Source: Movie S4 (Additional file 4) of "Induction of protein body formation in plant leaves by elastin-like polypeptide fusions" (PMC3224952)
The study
The authors transiently express fluorescent proteins, with or without an ELP tag (28 repeats of VPGVG), in Nicotiana benthamiana leaves by Agrobacterium infiltration. They target them to different cell compartments and test what the tag does to protein accumulation and localization.

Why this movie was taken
It is part of the basic description of living leaf epidermal cells expressing pPGEK, a GFP-ELP fusion with a secretory signal peptide and a KDEL endoplasmic reticulum (ER) retention signal. Green is GFP fluorescence from this fusion; the authors call the round bright green particles protein bodies. No drug treatment is mentioned for this movie. It is a single-panel confocal time-lapse: 60 frames over 2 min 58 s, about 3 s apart. No clock is printed. Scale bar 5 µm. The days after infiltration, and whether the p19 silencing suppressor was co-expressed, are not stated for this movie.

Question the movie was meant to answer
How do the GFP-labelled protein bodies behave over a few minutes in living leaf epidermal cells?

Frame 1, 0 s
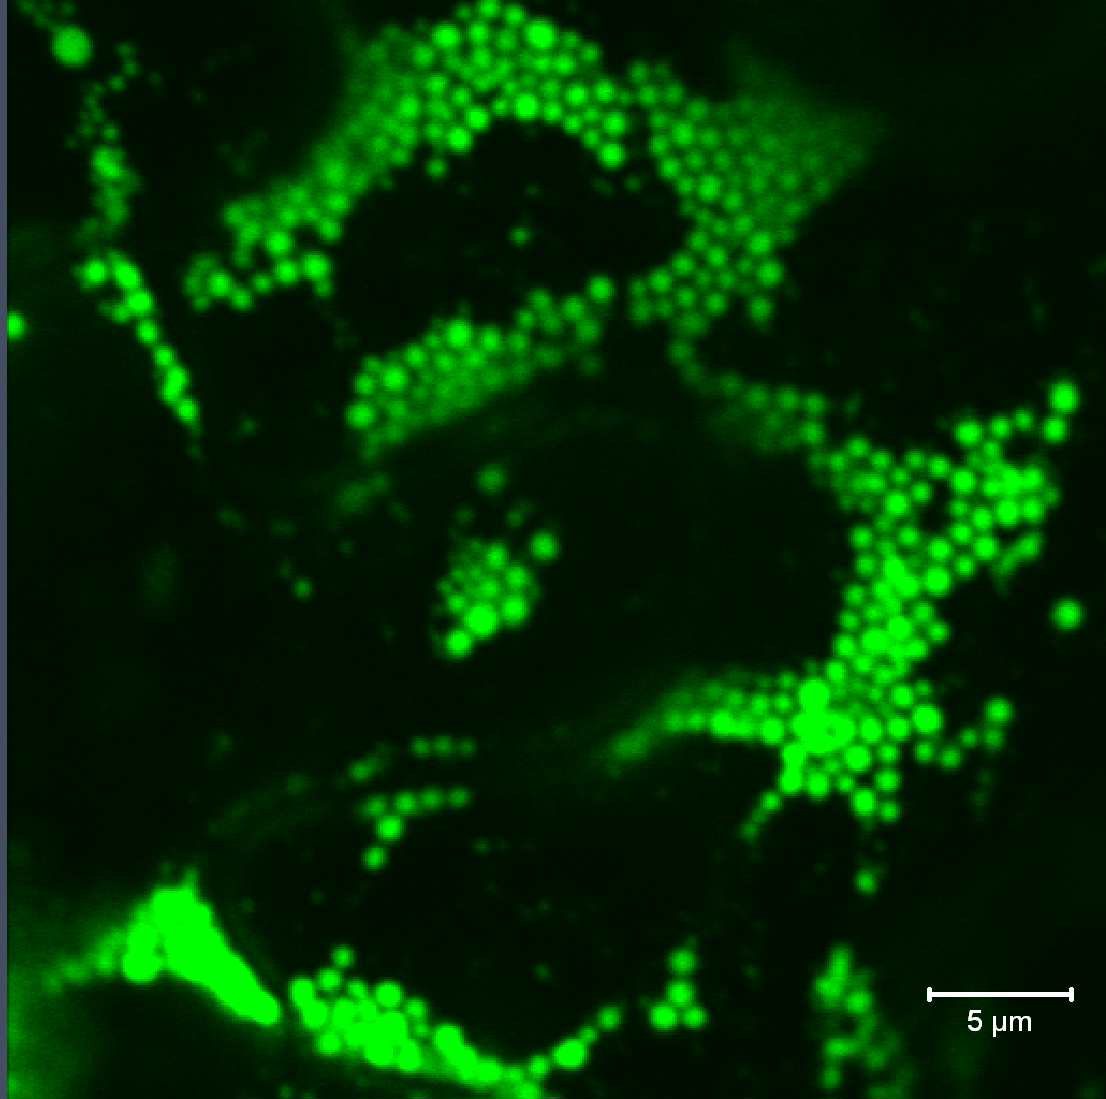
Leaf epidermal cells are mostly vacuole, with the cytoplasm pressed into a thin layer beneath the wall and into strands that thicken where they meet. In plant cells generally, the ER runs through this cytoplasm as tubules and sheets, and myosins pulling along actin keep ER and organelles streaming. Here the signal peptide sends the GFP-ELP fusion into the ER, and KDEL returns escaped molecules from the Golgi. ELP repeats tend to self-associate when concentrated, so the fusion probably condenses inside the ER lumen into bodies that remain wrapped in ER membrane. The movie asks whether these bodies sit still, travel or fuse.

At the start the cells have already accumulated a great deal of fusion: hundreds of round GFP bodies, mostly 0.5 to 1 µm across, crowd the cytoplasm. They pack side by side yet mostly keep separate outlines, while the brightest clumps are too saturated to resolve. The bodies border dark regions, probably vacuole or unlabelled organelles, and some line up in single file, as if confined to narrow strands. Little ER network shows between them, so much of the fusion seems to be in bodies, though a dim network could be lost at this display setting. One frame cannot reveal motion; the single-file rows and isolated bodies are the places to watch for it.

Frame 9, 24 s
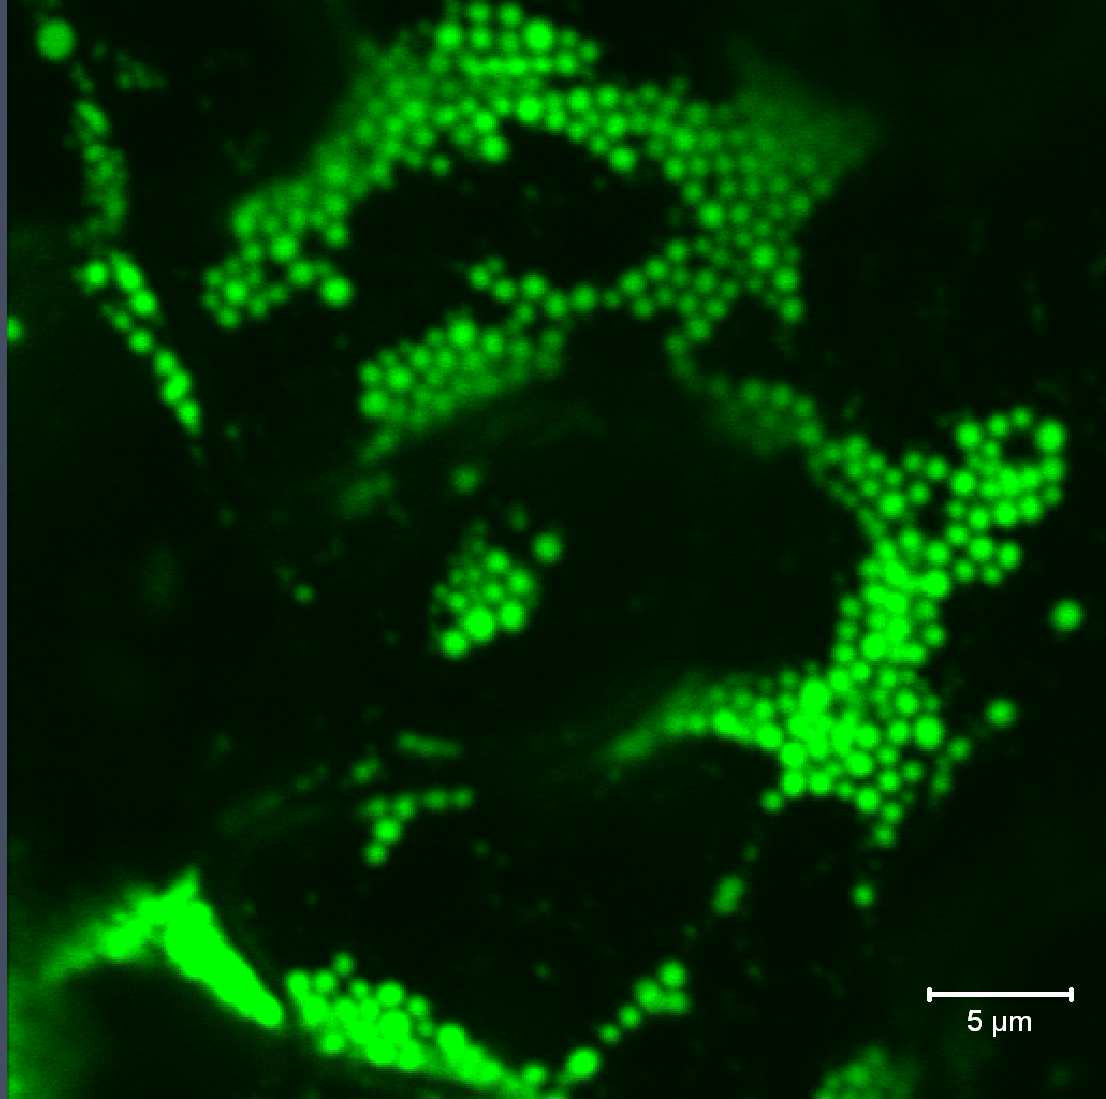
The bodies are mobile, but unequally so: most crowd and shuffle in place, one patch slides away whole, and a few travel along thin cytoplasmic paths. The patch, around ten bodies lying farther out from the hub, retreats from it by about 3.5 µm, fastest in the first 9 s, until only a dim edge is left in view. The clearest single traveller leaves a small group below the main hub, covers roughly 2 µm toward the hub between about 9 and 15 s, then nearly stalls. Both move at a few tenths of a µm per second, well below the several µm/s that fast streaming can reach in plant cells, and in opposite directions within a few µm of each other, so one common current cannot carry them. A faint beaded line now joins the small group to the hub, suggesting a strand. This start-and-stop travel fits actin-myosin transport, probably through the surrounding ER or flowing cytoplasm, though neither is labelled.

Elsewhere, bodies slide into gaps in the upper arc and bridge the space to the cluster below, while others close into a ring at the hub's upper edge. The central island and a lone body near the hub barely move, so the whole field has not drifted. Touching bodies keep separate outlines, and no fusion is evident.

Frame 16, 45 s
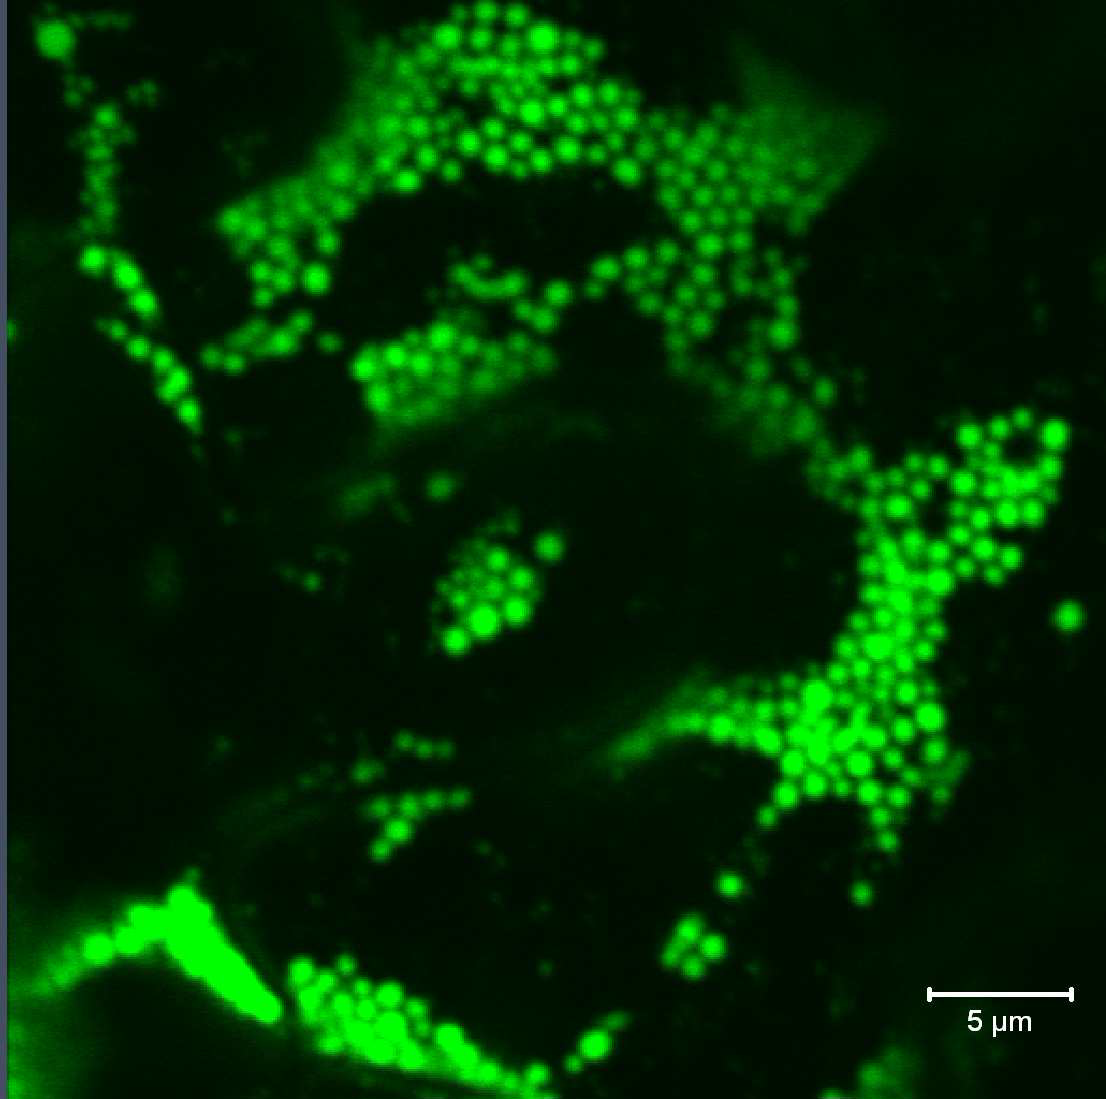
The cytoplasm is reorganising by passing whole groups of protein bodies between regions, while other groups stay parked. Until about 36 s, the lobe at the left end of the upper arc holds together. Its outer bodies then peel away, stretch into a row and move a couple of µm toward the lower cluster, almost reaching it by 45 s. On the arc's right flank, bodies string out at about 36-39 s into a new path toward the hub. Bodies in the arc also spread into the dark space it encloses.

Moving in file suggests shared transport, probably by actin-myosin-driven flow of ER and cytoplasm through a strand, rather than independent diffusion. The small group below the hub creeps almost 2 µm toward it, rounding up and separating from its trailing body, so the link between them is flexible or temporary. Beside the hub, the outermost body of a short arm slides inward between about 33 and 39 s, elongating as it moves, and docks on the hub's edge, where it stays a distinct body. The central island still holds its place, and crowded bodies keep their outlines, with no clear fusion.

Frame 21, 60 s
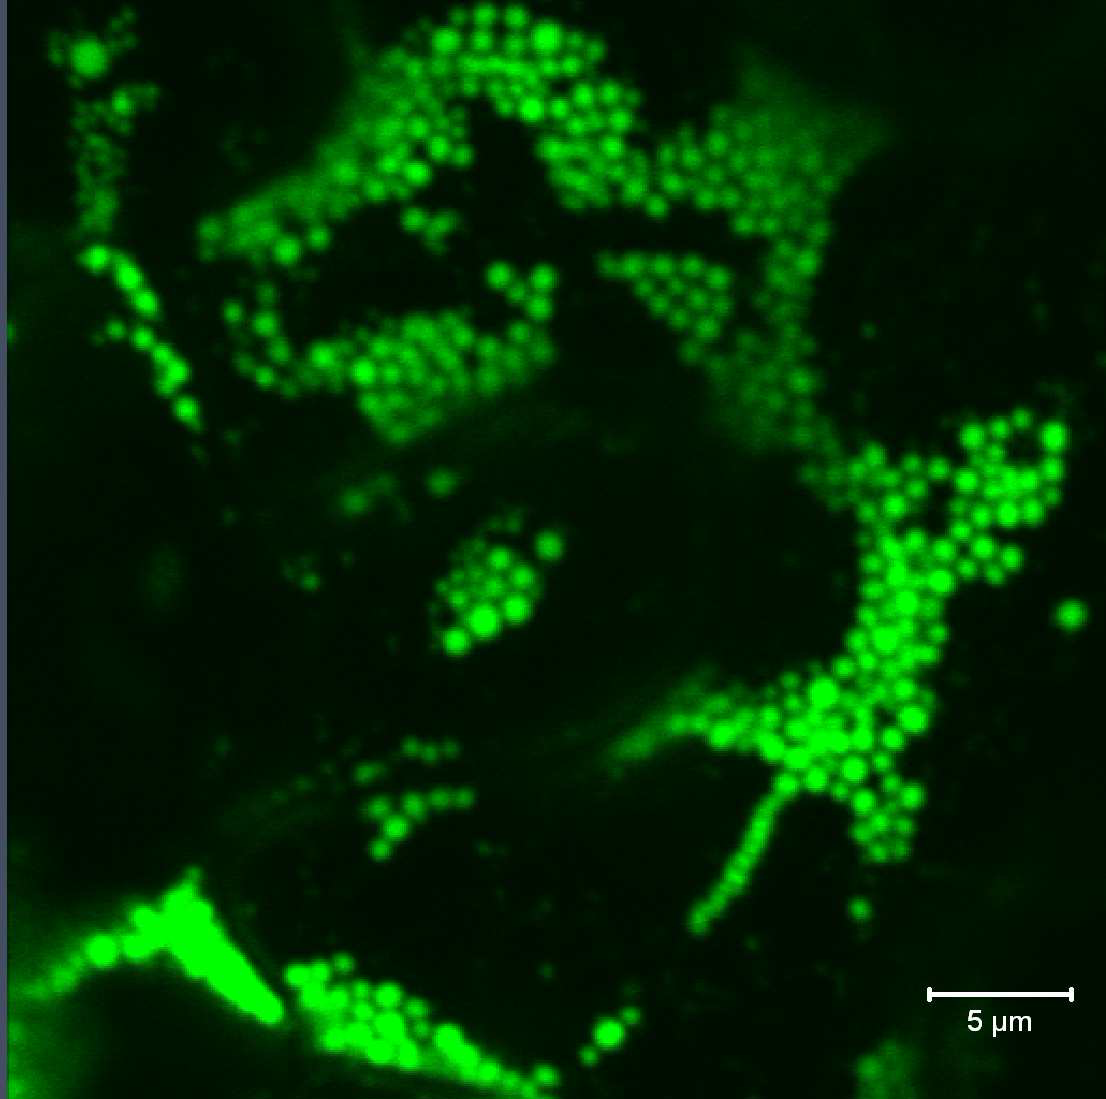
Protein bodies are now being drawn into narrow strands that link separate cytoplasmic pools, while other links break. The group below the hub unravels from about 48 s, falls into single file and by 57-60 s forms a straight, beaded rod about 6 µm long reaching the hub. A clump becoming a straight file suggests confinement in a thin strand, probably organised by actin, with myosin-driven flow or strand tension aligning it. At 60 s the bodies smear into a nearly continuous rod along the strand's axis; since separate bodies entered the file only seconds before, this probably reflects movement during the scan rather than fusion.

The row from the arc's left lobe reaches the lower cluster by about 51 s and feeds into its edge. On the other side, the bridge from the right flank thins and breaks between 48 and 54 s, a few bodies drift back toward the arc, and a cleft opens in the arc itself. The central island stays parked, so transport remains local.

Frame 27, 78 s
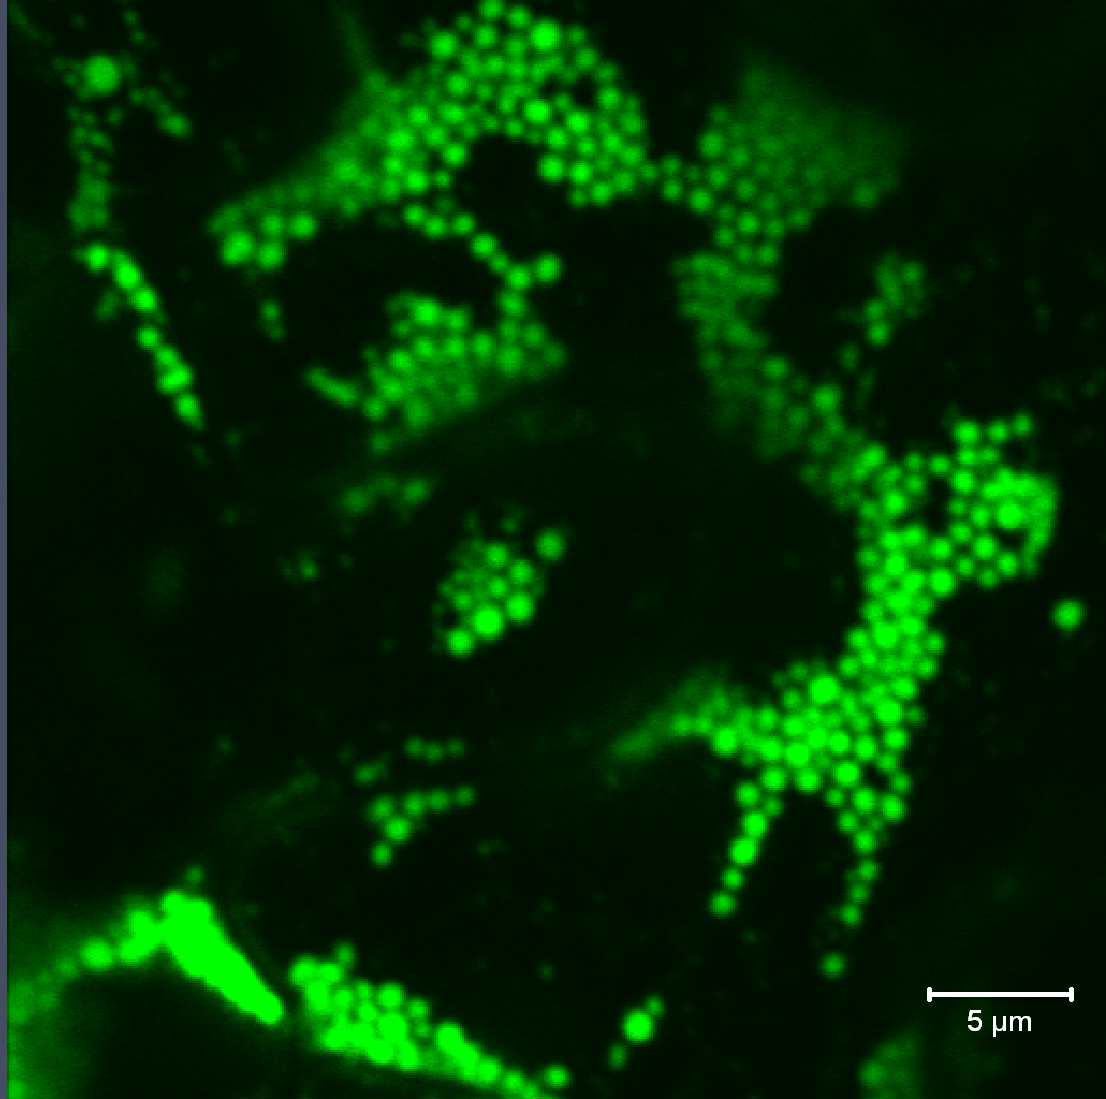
The cytoplasmic network is swapping its connections: old strands drain and snap while new ones take over, so protein bodies are rerouted and no large pool loses all its links during this interval. The column joining the upper right pool to the hub thins to roughly single file by 66 s and breaks near its top around 69-72 s, its remnants swinging outward. Meanwhile the neighbouring wedge meets the upper pool and broadens into a replacement bridge. Inside the arc, bodies link into a chain reaching the lower cluster as the row from the left lobe breaks up. Actin-myosin remodelling of strands and their ER probably drives this, with membrane tension helping to pull thinned links apart.

Traffic at the hub runs both ways: the rod shortens by about 1 µm, while an adjacent lobe stretches outward into a second file. By 63 s the rod again shows separate, ordinary-sized bodies, which supports motion blur at 60 s and shows that lining up in a strand did not make them coalesce. The central island stays parked, and no fusion is evident.

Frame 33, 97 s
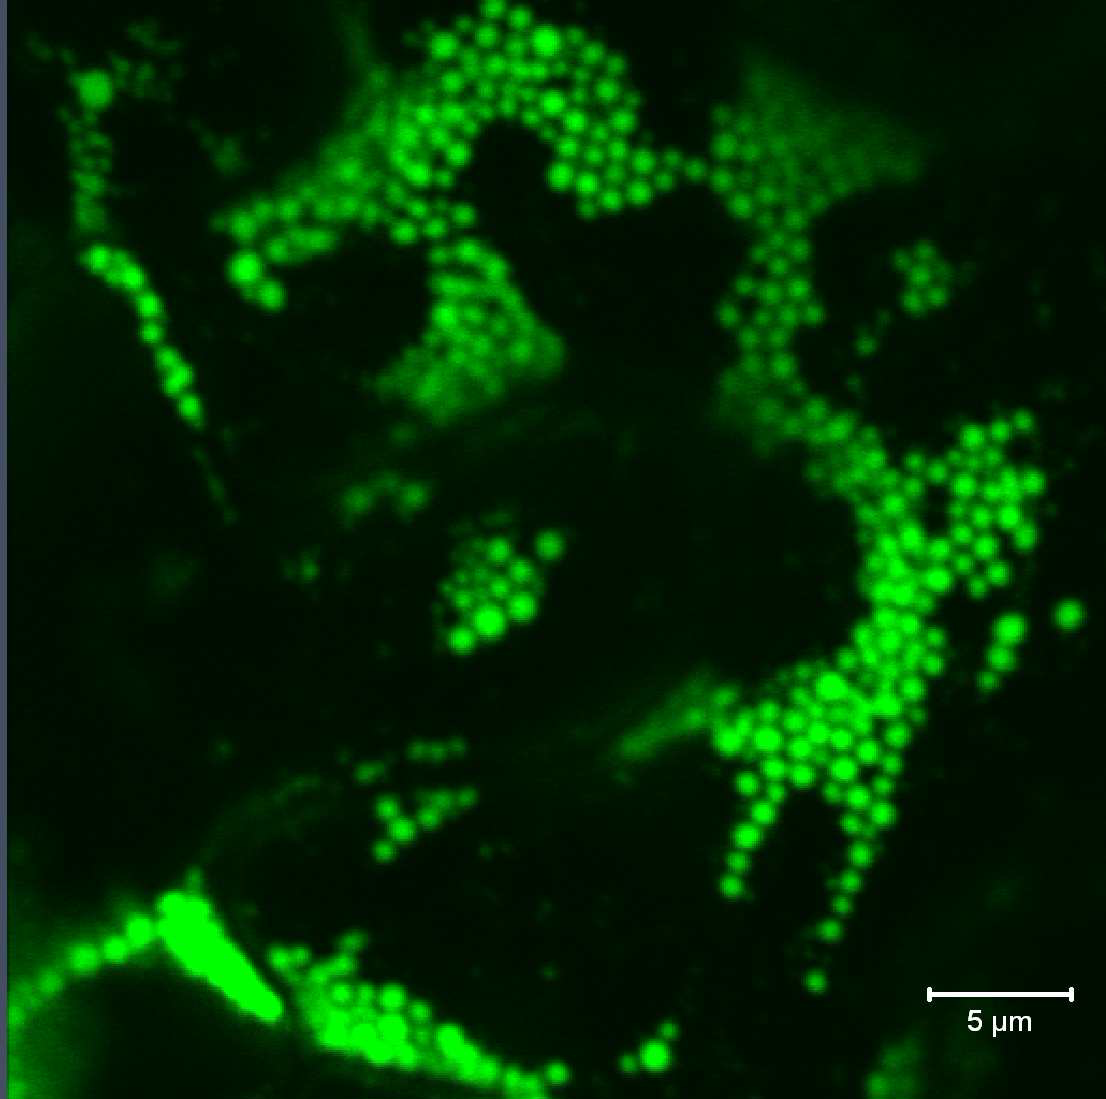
The lower cluster stays in place for most of this interval, then abruptly feeds toward the arc, so transport here comes in bursts. Its linking chain thins and opens a gap at the arc end around 87-91 s. Between 91 and 97 s the cluster's bodies surge a couple of µm into the chain, making a broad bridge back to the arc and emptying the cluster's far end. Their smeared outlines at 97 s probably reflect movement during the scan, not fusion. A broken link can therefore reform within seconds. Renewed myosin pulling on the ER, or cytoplasm flowing into the strand, could explain such a collective surge.

The replacement bridge to the hub slims into a column of distinct bodies, so it persists but carries a thinner layer. The hub's outer lobe loosens, and by 91-97 s a short file has separated near the lone body, which still barely moves. One file below the hub retracts slightly while its neighbour reaches outward, and the central island stays parked, suggesting local control or tethering.

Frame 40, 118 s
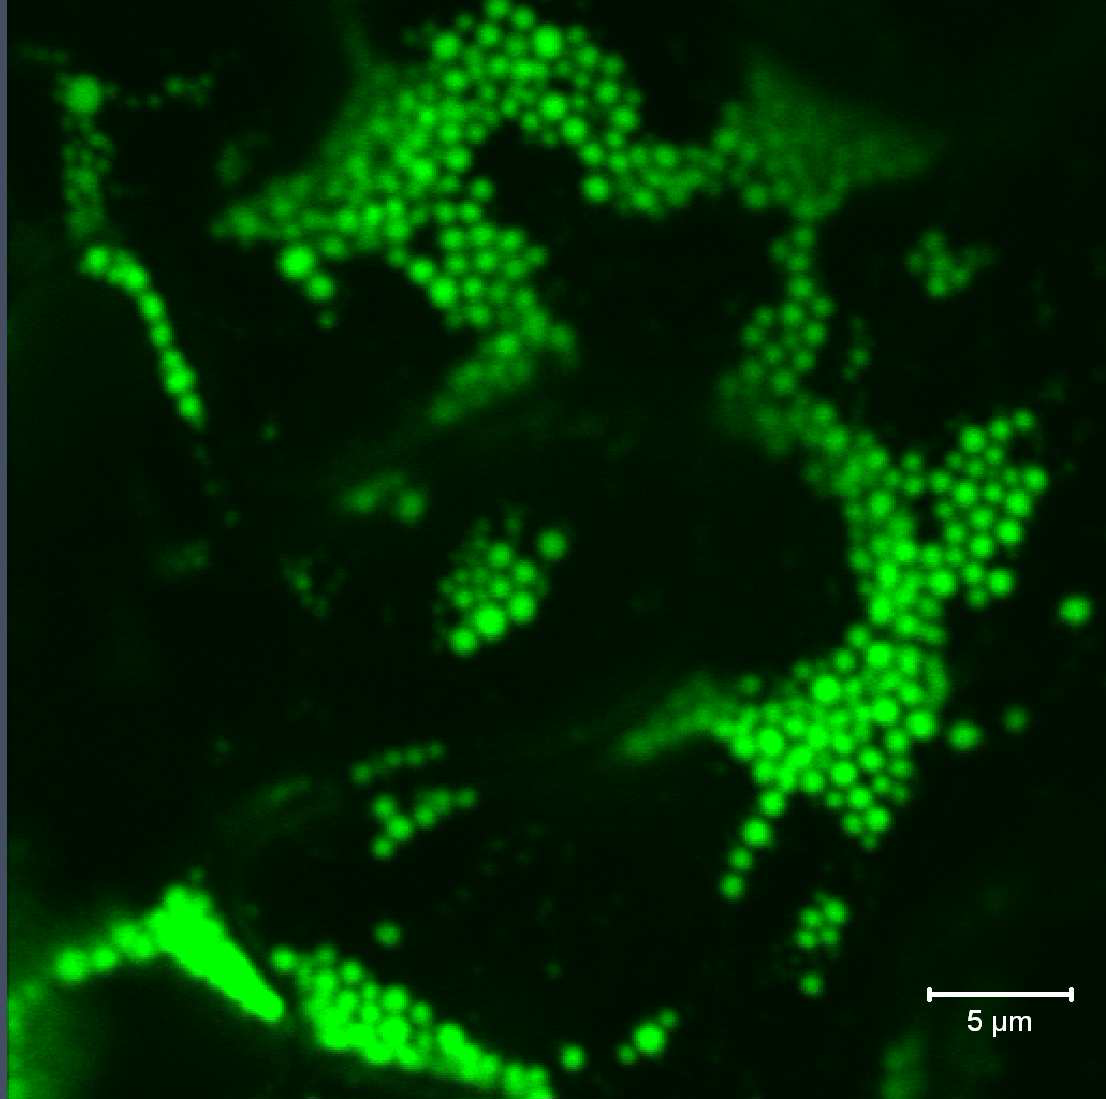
The lower cluster keeps draining into the arc, then settles, while transport picks up elsewhere. Its bodies feed up the bridge until about 109 s, leaving a tapered tail, and change little afterward. Bodies smeared at 97 s regain separate outlines by 100-103 s, supporting motion blur rather than fusion. At 115-118 s the arc's right flank surges toward the upper right pool in turn, widening a one-body link into a broad bridge as the column to the hub narrows at its top. Such shifting bursts suggest locally switched actin-myosin pulling or cytoplasmic flow, not one steady stream.

Below the hub, the longer file breaks around 103 s: its inner part withdraws into the hub, while its outer bodies bunch into a detached clump. Loss of strand tension could explain both. The short file near the lone body reaches the hub's edge by about 109 s, and a couple of bodies then extend outward again. The central island remains parked.

